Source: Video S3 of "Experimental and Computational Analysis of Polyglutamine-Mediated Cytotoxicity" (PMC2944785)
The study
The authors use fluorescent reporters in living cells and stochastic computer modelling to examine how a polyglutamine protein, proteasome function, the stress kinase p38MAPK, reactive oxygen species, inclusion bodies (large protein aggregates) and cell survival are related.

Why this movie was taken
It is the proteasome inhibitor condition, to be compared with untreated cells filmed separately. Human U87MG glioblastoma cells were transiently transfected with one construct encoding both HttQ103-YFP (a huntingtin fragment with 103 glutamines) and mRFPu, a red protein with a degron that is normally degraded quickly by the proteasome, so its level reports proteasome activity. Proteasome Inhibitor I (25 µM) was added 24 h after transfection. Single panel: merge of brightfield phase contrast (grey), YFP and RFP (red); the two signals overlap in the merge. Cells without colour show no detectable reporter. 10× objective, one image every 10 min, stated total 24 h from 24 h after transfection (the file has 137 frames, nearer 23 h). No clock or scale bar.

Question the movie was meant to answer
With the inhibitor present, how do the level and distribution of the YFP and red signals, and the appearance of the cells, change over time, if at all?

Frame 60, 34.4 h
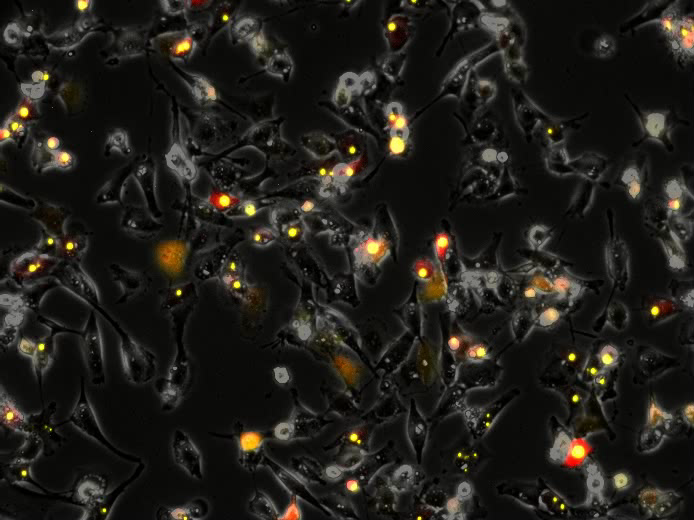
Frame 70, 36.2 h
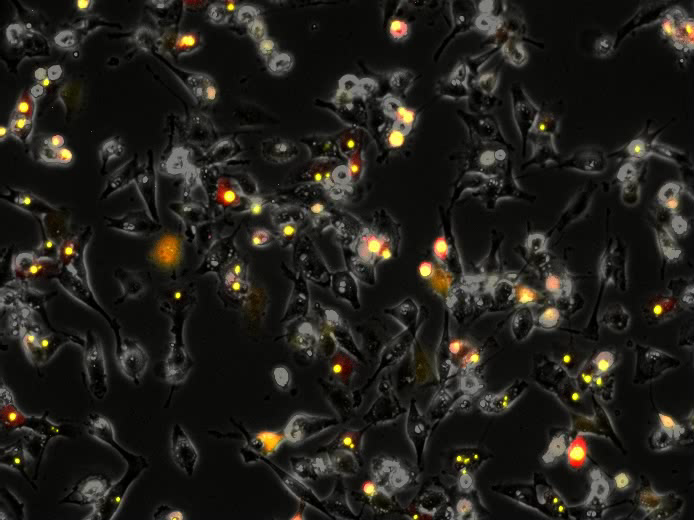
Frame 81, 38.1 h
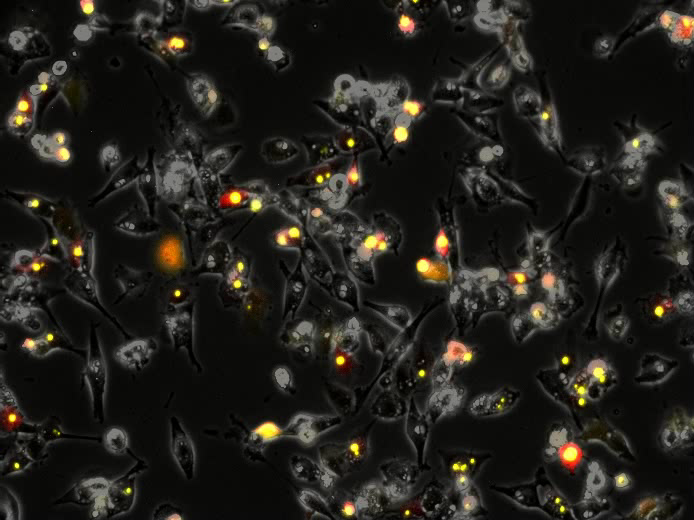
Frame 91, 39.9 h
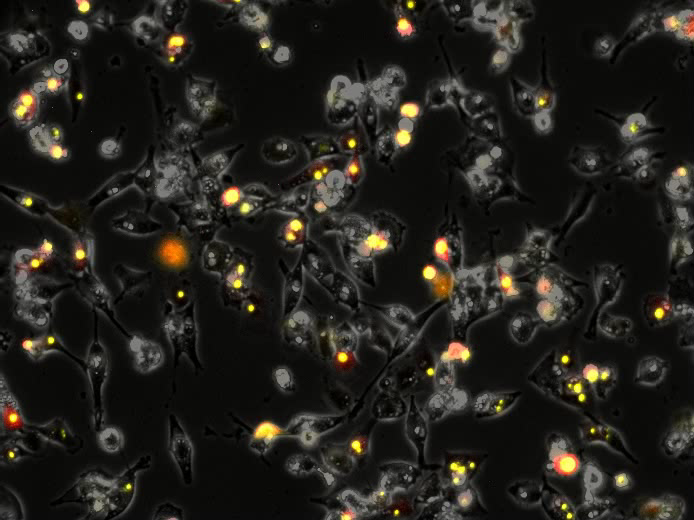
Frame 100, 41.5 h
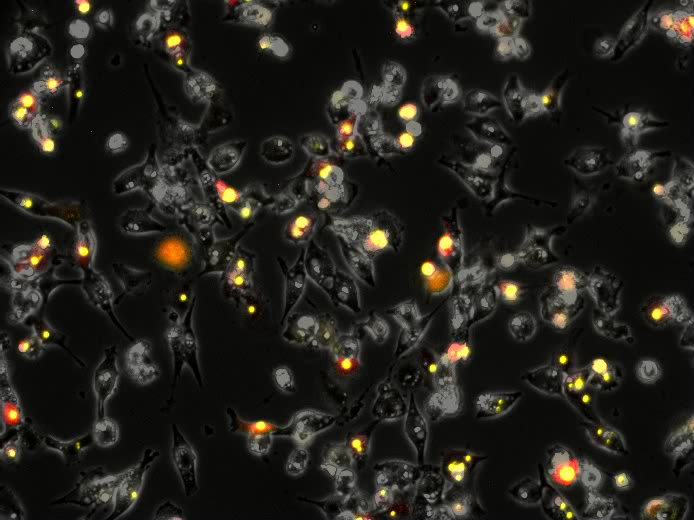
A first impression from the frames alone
Prolonged contact with an inclusion-bearing neighbour does not promptly seed a soluble cell. From about 34 h this diffuse cell lies against a cell with a large inclusion and stays soluble until about 42.5 h, then drains into one focus by 43.1 h. The neighbour's mRFPu halo fades around 36-38 h while its inclusion stays bright, so that cell may have been damaged and its aggregate exposed. This is a natural test of cell-to-cell seeding: transfer of polyglutamine aggregates is reported in other systems, yet about 8 h of contact had no prompt effect here. The final conversion could be spontaneous or a delayed transfer, and projection cannot prove membrane contact.

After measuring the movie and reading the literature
Touching an aggregate-bearing neighbour gives no prompt seeding
Two cells full of dissolved huntingtin fragment lay against clump-bearing neighbours for about three and eight hours before forming their own clumps, the first and the last of eight cells to do so, so this movie shows no consistent effect of contact and is too small to rule one out.

The tests that would settle seeding cannot be run on this movie: donor and recipient carry the same tag, 10x projection cannot show membrane contact, and only two contact cells are usable. What follows is timing.

Mutant huntingtin aggregates can pass between cells, so a soluble cell against an inclusion-bearing neighbour looks like a natural experiment. The central description holds. In the fluorescence-only version of the same field, the gap to the neighbour's inclusion reaches the measurement floor by frame 60-61 and stays there to frame 105. The cell remains diffuse for about 7.8 h, gains one focus at frame 107 and drains within two frames.

The detail about the neighbour does not hold as stated. At frames 62-64 it rounds and its red gathers round the inclusion. Red-only signal later falls by about half, partly beneath a larger saturated disc, and some remains to the end. Rounding may mean stress; no marker shows death or an exposed aggregate.

A second pair was missed: contact from frame 50, focus at frame 67. So 2 of 2 contact cells stayed soluble for 2.5 h, but only 1 of 2 for 8 h. Among cells still diffuse at frame 60, eight converted. The contact cells were first (67) and last (107); six without contact fell between, at about 68 to 101. That shows no consistent shift, with two cells unable to reveal a modest one. The early, dim second pair counts against dismissing contact.

Focus position is also divided. In pair 1 it lay nearer the donor inclusion than 86% of the cell, expected by chance about one time in seven. In pair 2, 57% of the cell was nearer the donor. The recipient's red/YFP rose fastest around contact, though it began earlier.

Cell-autonomous nucleation is the best reading, by inference, and agrees with the paper's sequence of reporter rise then inclusion (Figures 2 and 3). My comparators are imperfect: the closest in mean YFP holds twice the total and has an inclusion 14-24 px away. The automated hazard was contaminated, and the untreated field gave no clean replicate.

The text and figures I read do not consider neighbours. The nearest opened source, a review, describes Q103 transmission in co-culture after three days; others report contact-enhanced transfer. Eight hours without conversion contradicts none of them. No prompt seeding in two pairs is supported; absence of seeding is not.

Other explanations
1. Delayed contact seeding (about 20%). For: pair 1's focus nearer the donor inclusion than 86% of the cell (chance about 0.14); pair 2 converted first of eight, after 2.8 h; both contact cells converted, against 6 of 9 others, three of which were dim, faded or lost. Against: pair 2's focus is not on the donor side; pair 1 converted last.
2. Overlap without membrane contact (about 15%). For: 10x widefield; donor rounded at frame 64 and may lie on top. Against: no measurable gap for about 47 frames while both shift position together. Not proof.
3. One cell, or fusion. Unlikely: separate cells before contact, two inclusions part at the end.
4. Passage of soluble red from donor to recipient. Recipient red/YFP rose fastest around contact (1.43 to 1.96, frames 57-69), which fits; but the rise began earlier (1.12 to 1.36, frames 43-55) and donor red was rising too. Not excluded.
5. Artefact. No field drift or jump and the same event is in S4, so the conversion is real; rounding and bloom account for at least part of the alleged halo fade.

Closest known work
Nearest opened: PMC5712341 (review, passages), describing Herrera 2011: Q103 halves in H4 glioma/HEK co-culture, transmission seen as diffuse signal after 3 days. Same: Q103, glioma-type cells, mixed culture. Differs: two tags, population readout, days. The primary paper PMC3037516 could not be opened.
PMC9448931 (review, passages): Ren 2009 HEK co-culture raised seeded aggregation, enhanced by lysing donors; Costanzo 2013 nanotube transfer. Differs: positive results with distinct tags.
PMC6025013 (review, passages): Q68 transfer required or was enhanced by cell contact, independent of dying cells. Differs likewise.
PMC2944785 (source, opened): intracellular conversion only.
Left as new: only the timing of two single contact pairs, 2.8 and 7.8 h, without a consistent effect.

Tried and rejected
Automated hazard by distance to the nearest inclusion. S4: strict events 12 per 1126 cell-frames beyond 15 px, 0 per 186 at 5 px or less; S2: 7 per 1280 beyond 15 px, 1 per 512 at 5 px or less. Not used: the tracker missed both real contact conversions, and many 'contacts' were bright diffuse cells, a cell's own inclusion or red debris. Two hand-identified events over 187 contact frames give 1.1% per frame (95% CI 0.13-3.9%) against 1.07% (0.55-1.9%), with the same contamination. All 12 strict S4 non-contact events came before frame 60, so the frame-60 risk set contains late converters only. Donor inclusion growth as recruitment of neighbour protein: not supported, the disc falls to about 60 px when the cell flattens. My first report called a comparator isolated and gave chance 0.1 for the focus position; both are corrected here.

